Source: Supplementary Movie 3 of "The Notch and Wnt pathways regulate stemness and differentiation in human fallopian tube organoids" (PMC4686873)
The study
The authors grow epithelial cells from healthy human fallopian tubes in Matrigel as hollow 3D organoids, and test what Wnt and Notch signalling do in them.

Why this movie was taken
It is part of the tests of Wnt signalling. Cells were given a lentiviral 7xTcf-eGFP reporter before organoid culture. Green (GFP) reports the canonical Wnt transcriptional response; red (mCherry) marks all cells carrying the reporter. Live confocal imaging. The large panel is the XY view; the strip above is XZ, the strip at left is YZ, and the small corner box seems to be a 3D overview. The grey background is probably transmitted light (not stated). The printed clock runs from 0 to about 70 h 57 min (caption: 72 h; main text: 40 h), about 10 min per frame if evenly spaced. Axis arrows: 26 µm in X and Y, about 18 µm in Z. The exact medium for this movie is not stated.

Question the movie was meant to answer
Is the Wnt reporter on in organoid cells, in which cells, does its signal change over time, and what do cells with and without it do?

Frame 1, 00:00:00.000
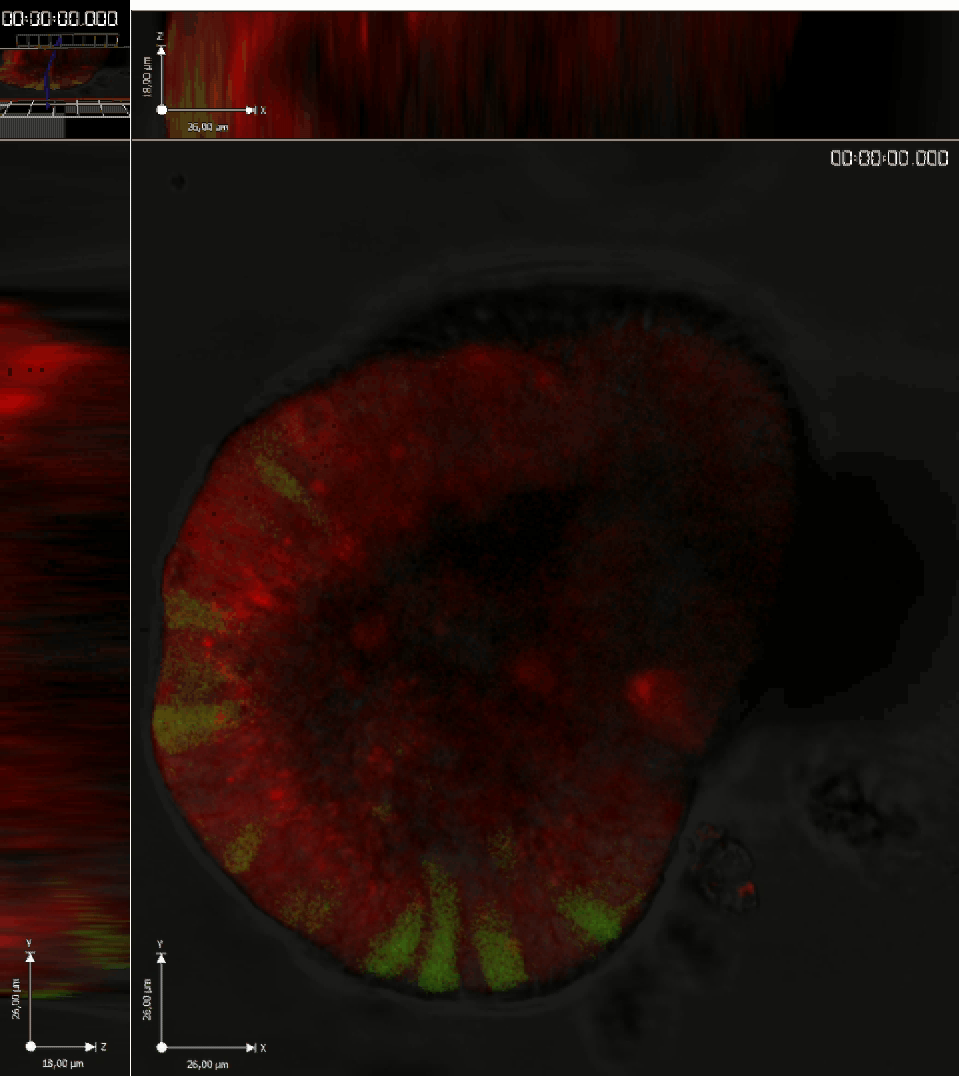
The fallopian tube epithelium has rebuilt itself here as a hollow organoid: a wall of columnar cells with their basal sides on the Matrigel and their apical sides normally facing a closed lumen, seen as the darker centre. In the tube, this epithelium consists mainly of secretory and ciliated cells, which this movie does not label separately. When Wnt ligand engages Frizzled and LRP receptors, β-catenin escapes degradation, enters the nucleus and joins TCF factors; the 7xTcf promoter converts that into eGFP. The experiment asks which cells make this response, whether it lasts, and how those cells behave. Because eGFP is typically stable for many hours, loss of signal will lag behind loss of Wnt activity.

At the start, the Wnt response is on in only a minority of cells. mCherry shows reporter-carrying cells through much of the wall, yet only about ten cells or small groups have clear GFP, several as wedges running from the basal edge toward the lumen. They lie along one side of the organoid, strongest at one end, among mCherry-positive neighbours without detectable GFP. Since those neighbours carry the reporter, the mosaic probably reflects cell-to-cell differences in Wnt response, although variable reporter expression could contribute. The opposite wall has weak mCherry, so its lack of GFP is less informative.

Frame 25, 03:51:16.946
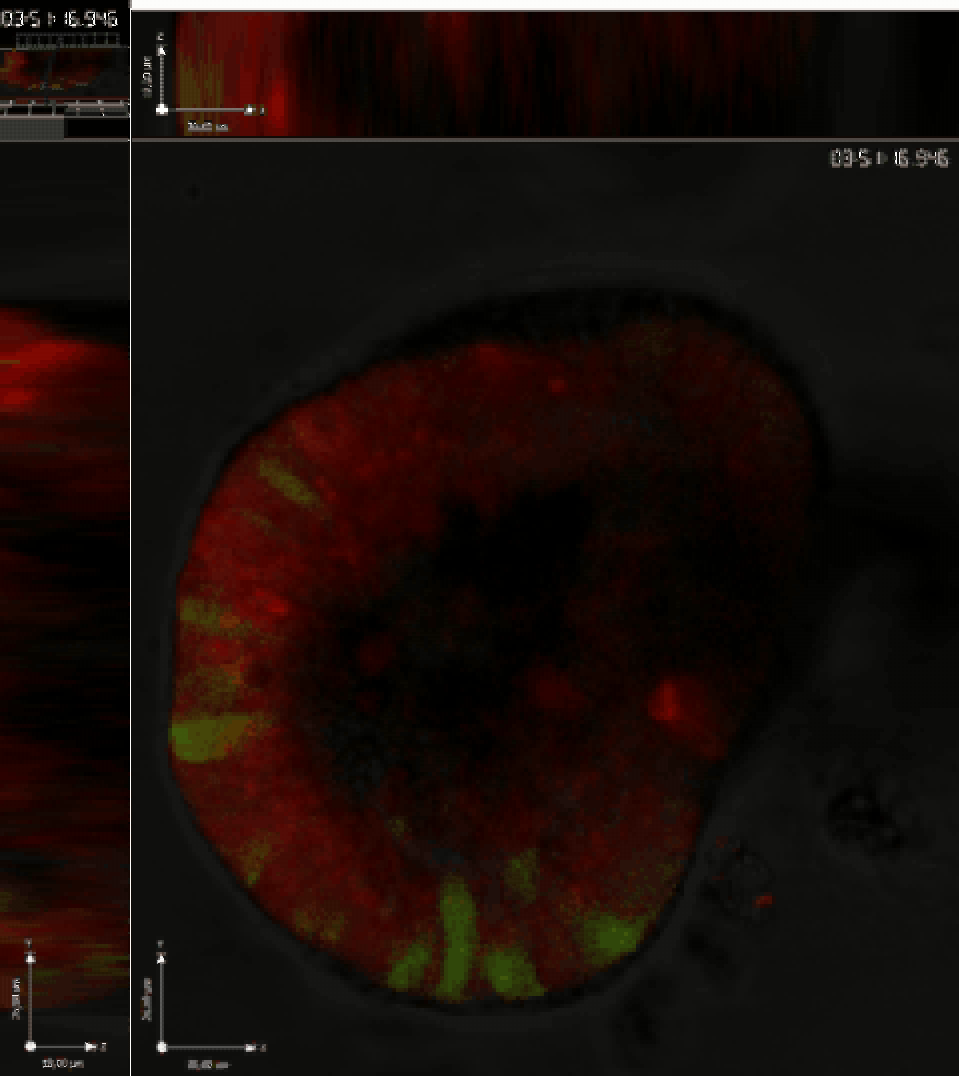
The Wnt response stays with the same minority of cells over nearly four hours. The wedges on the side wall and the stronger group at one end can each be matched to their starting positions after allowing for a small drift of the whole organoid. I see no clear new GFP-positive cell among their mCherry-carrying neighbours, and GFP averaged over the wall hardly changes, so the response is not visibly spreading. Persistent GFP fits continuing β-catenin/TCF transcription, but a stable pool of earlier protein would look the same over this short time.

mCherry within the wall falls by only about 6%, while the diffuse mCherry over the lumen drops by about two-thirds. Bleaching would dim both alike, so the section has probably moved to a level with less wall above or below the lumen, or stray label has cleared from it. The brightest side-wall cell looks slightly greener, too little to call rising Wnt activity. Fainter cells fade and return, as expected if they cross the optical plane. The epithelium keeps its columnar wall and darker centre, with no division or cell loss that I can identify.

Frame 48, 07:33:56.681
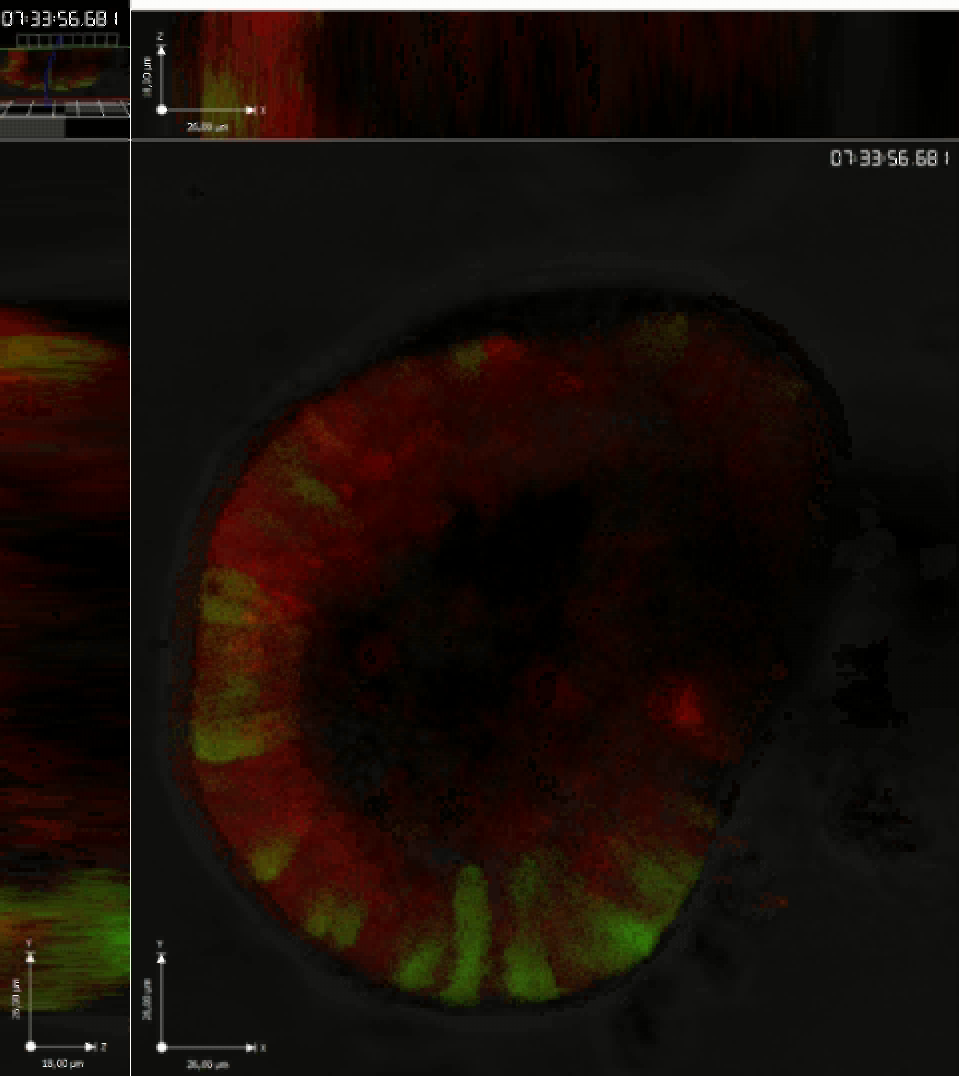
The Wnt response now shows in more of the epithelium. The original wedges remain, and the stretch of side wall between the two main ones has filled with patches of GFP separated by weaker tissue. The two faint cells nearer the strong end have become distinct, GFP extends further along that end, and weak patches have appeared in the upper wall, which previously looked negative.

The gain is steepest at the strong end, where mean GFP rises by about 60% while mCherry stays level, so brighter illumination or sharper focus alone would not explain it. It builds over hours and fits slow eGFP accumulation from β-catenin/TCF transcription. In the YZ view GFP rises at this end through the whole imaged depth, about 36 µm, which is hard to explain by a small shift in focus, although sideways drift through this fixed plane could add different cells. The lumen also loses its remaining mCherry haze, so the optical section has probably changed as well and may contribute. Many mCherry-positive neighbours still lack clear GFP, so the response remains mosaic, and I identify no division or cell loss.

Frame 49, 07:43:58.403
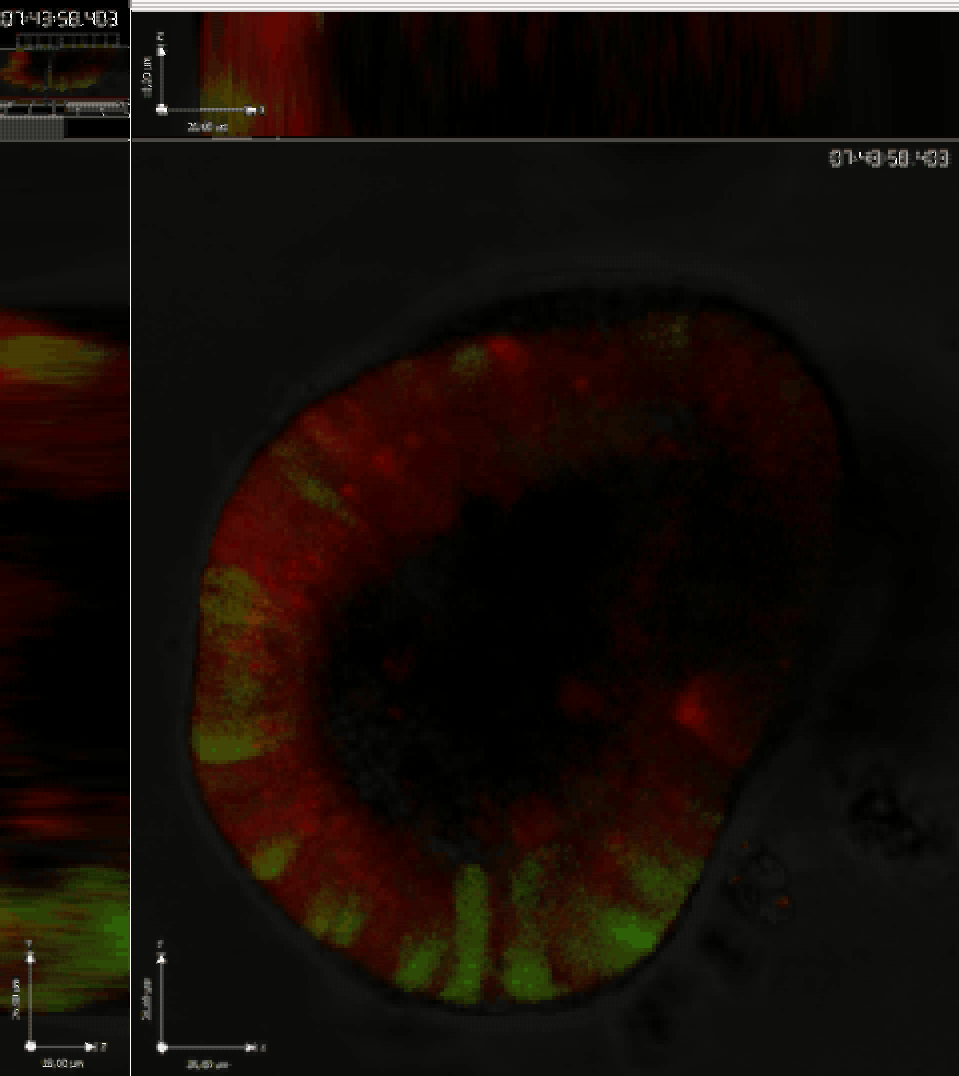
The Wnt response does not visibly change over these ten minutes, as expected for a reporter that needs transcription, translation and eGFP maturation. The same GFP-positive cells persist, including the tall columnar cell spanning the wall at the strong end and the thin wedge farther up the side wall. Their mCherry-positive neighbours remain without clear GFP.

The lumen and wall look more sharply separated, but such an abrupt clearing throughout the image is a video refresh rather than lumen expansion in this interval. The gains of the preceding hours survive it: the two cells nearer the strong end, the patches on the side wall and the weak upper-wall signals all remain, so they are real GFP profiles and not compression residue. The transmitted outline of the organoid fits the edge of the labelled epithelium.

A few mCherry-positive bodies lie in the lumen, possibly shed cells or debris, but I see no cell leaving the wall.

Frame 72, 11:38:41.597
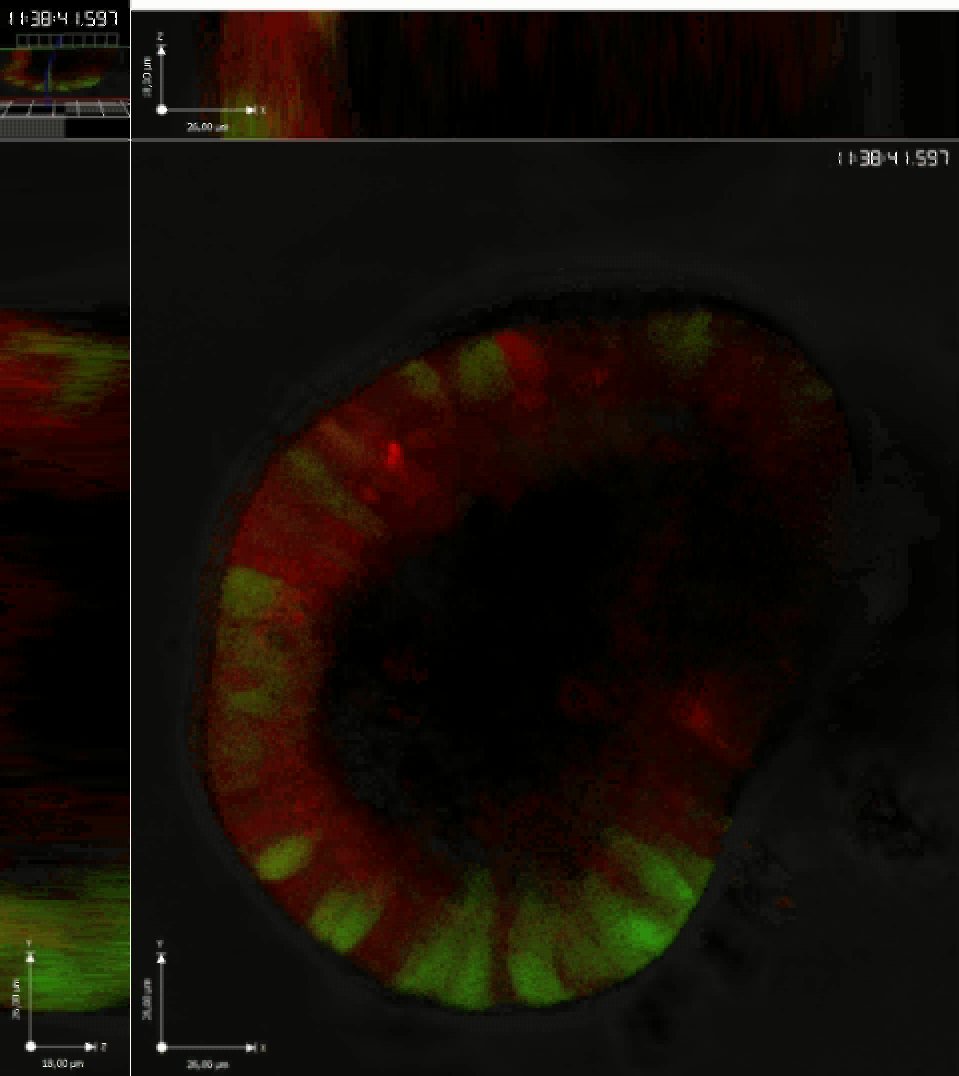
The Wnt response strengthens most at the end where it was already concentrated: mean GFP there rises by nearly half over four hours while mCherry stays level, and separate columns broaden into a fan of wedges with narrow mCherry-positive gaps. The rise appears through the whole depth of the YZ view, so slow eGFP accumulation driven by β-catenin/TCF is a good explanation, with drift through fixed planes a possible contributor. In the upper wall, the faint patch beside a bright mCherry cell grows over a few hours into a distinct GFP-positive cell, with a second next to it and another farther along.

The side wall as a whole changes little, and its brightest wedge goes the other way, losing about half its signal over about three hours while its surroundings keep mCherry. Ordinary fluorescent proteins have half-lives above about 20 h (PMC6660218), so Wnt shutdown alone would rarely remove eGFP so quickly; the cell more likely moved out of plane. The side wall's fluorescent edge also lies farther inward, fitting drift or a change in organoid shape; the old transmitted outline is probably a video remnant.

The response remains mosaic, and I see no clear division or cell loss.

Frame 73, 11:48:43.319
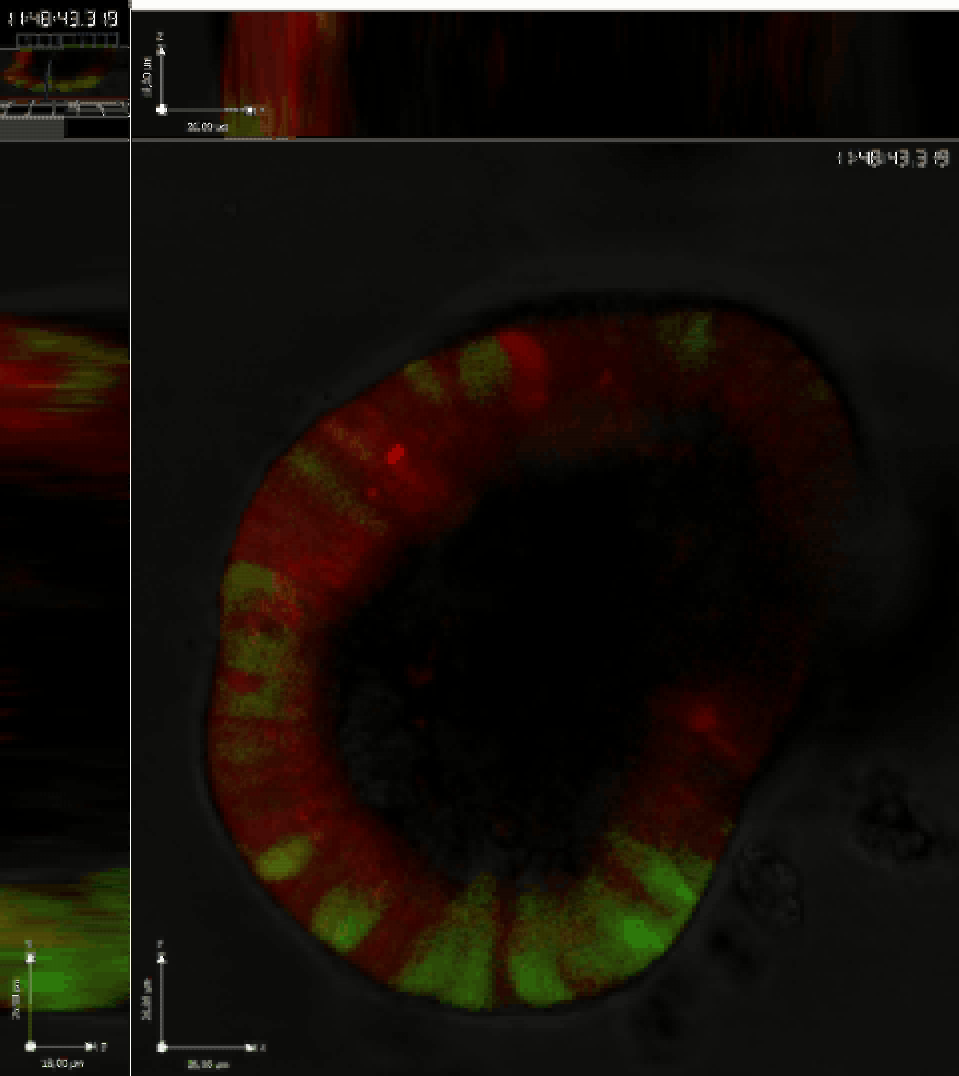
The Wnt response holds steady over these ten minutes: each GFP-positive cell keeps its place, from the fan of wedges at the strong end to the newer cells in the upper wall beside the bright mCherry cell. Those newer cells survive what looks like another video refresh, so their GFP is not a leftover of compression, although a changing optical section remains possible.

The transmitted basal outline now follows the fluorescent edge, supporting a real inward displacement of the side wall, by drift or reshaping, over the preceding hours. Within that wall, a small mCherry-rich, GFP-poor oval sits between GFP-positive areas, so neighbours in close contact still differ in reporter signal; whether it is a separate cell is unclear. Much of the faint mCherry in the lumen has vanished at once, so it was probably a video remnant rather than shed cells. I see no division or cell loss.

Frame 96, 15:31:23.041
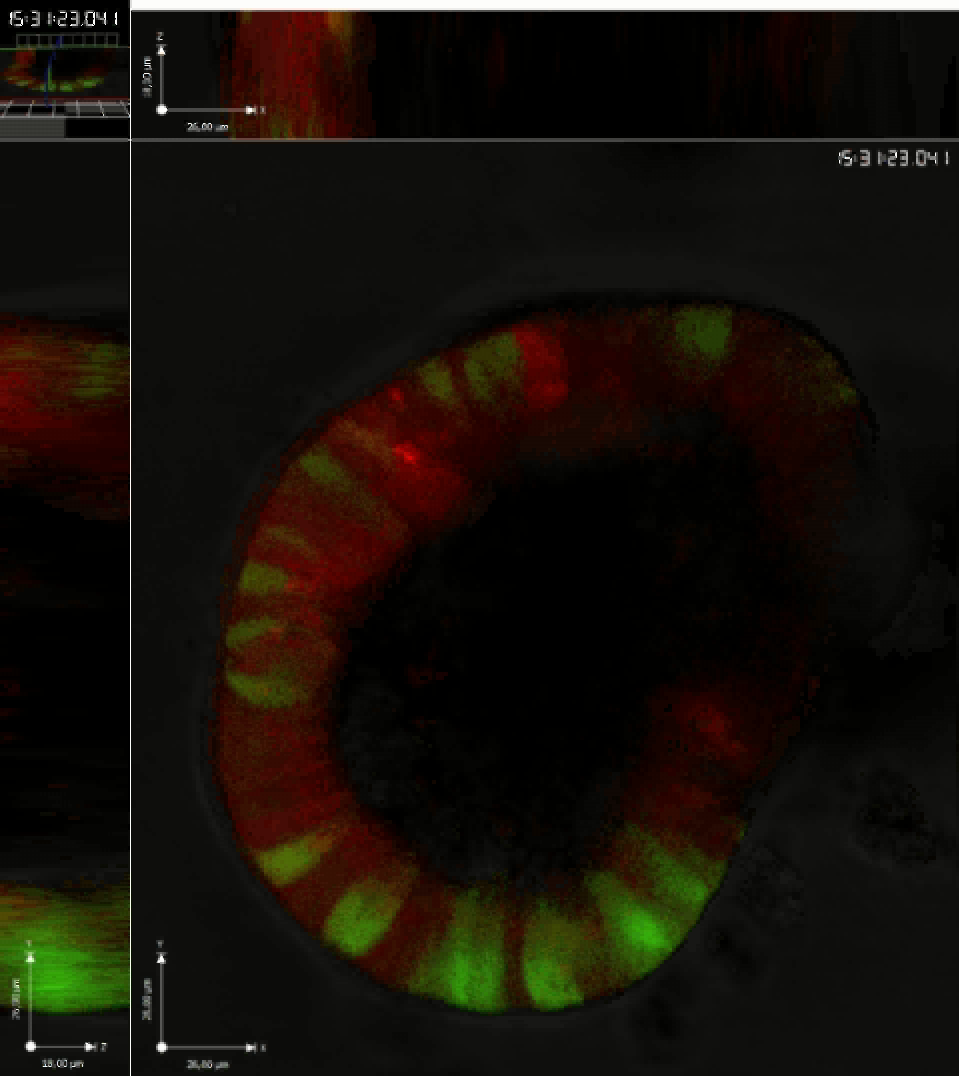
The Wnt response persists in the same mosaic pattern for almost four more hours. The brightest cell at the strong end and the GFP-positive cell farthest along the upper wall gain signal gradually, and faint GFP appears beyond the latter. Continued eGFP production under β-catenin/TCF control would fit, though optical sectioning could contribute. mCherry-positive cells remain GFP-poor between the bright columns.

The two separate GFP-positive cells low on the side wall now look like wedges tapering toward the lumen, probably because the section passes along more of their columnar length. Higher up, the broad GFP area resolves into narrower profiles, two curving around a GFP-poorer centre, and the small mCherry-rich oval fades. Cells shifting through the optical plane explain this better than Wnt shutdown, given eGFP's stability.

GFP-positive cells on opposite walls shift a few micrometres in the same direction, so the side wall's inward displacement is mostly whole-organoid drift, not the reshaping I left open earlier. I see no clear division or cell loss.

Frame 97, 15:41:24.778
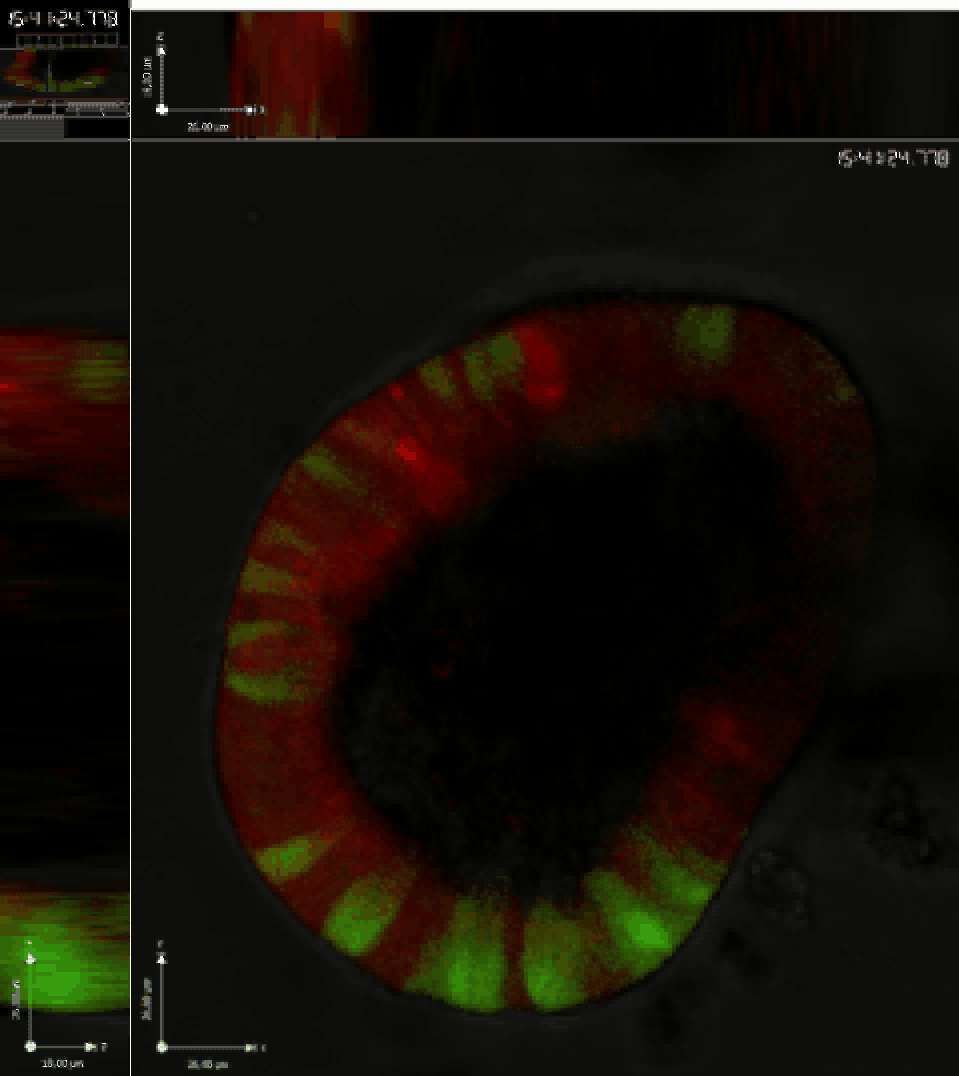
The Wnt response does not visibly change over these ten minutes, which is too short for much eGFP to be made or lost. The same GFP-positive cells persist at the strong end, low on the side wall and in the upper wall. Most of the difference is again a sudden sharpening typical of a video refresh.

The refreshed view helps in three places. The two curved GFP profiles on the side wall remain, with mCherry-positive, GFP-poor tissue between them, so this contrast between close neighbours is not a compression remnant. A narrow mCherry-positive strip still separates the two broad columns at the strong end, probably a thin non-responding cell or the edge of one. The weakly labelled opposite wall now appears as a continuous epithelium enclosing the lumen. The faint GFP I noted beyond the farthest upper-wall cell shrinks to a small, dim patch, so it is weak evidence for a new responder. I see no division or cell loss.

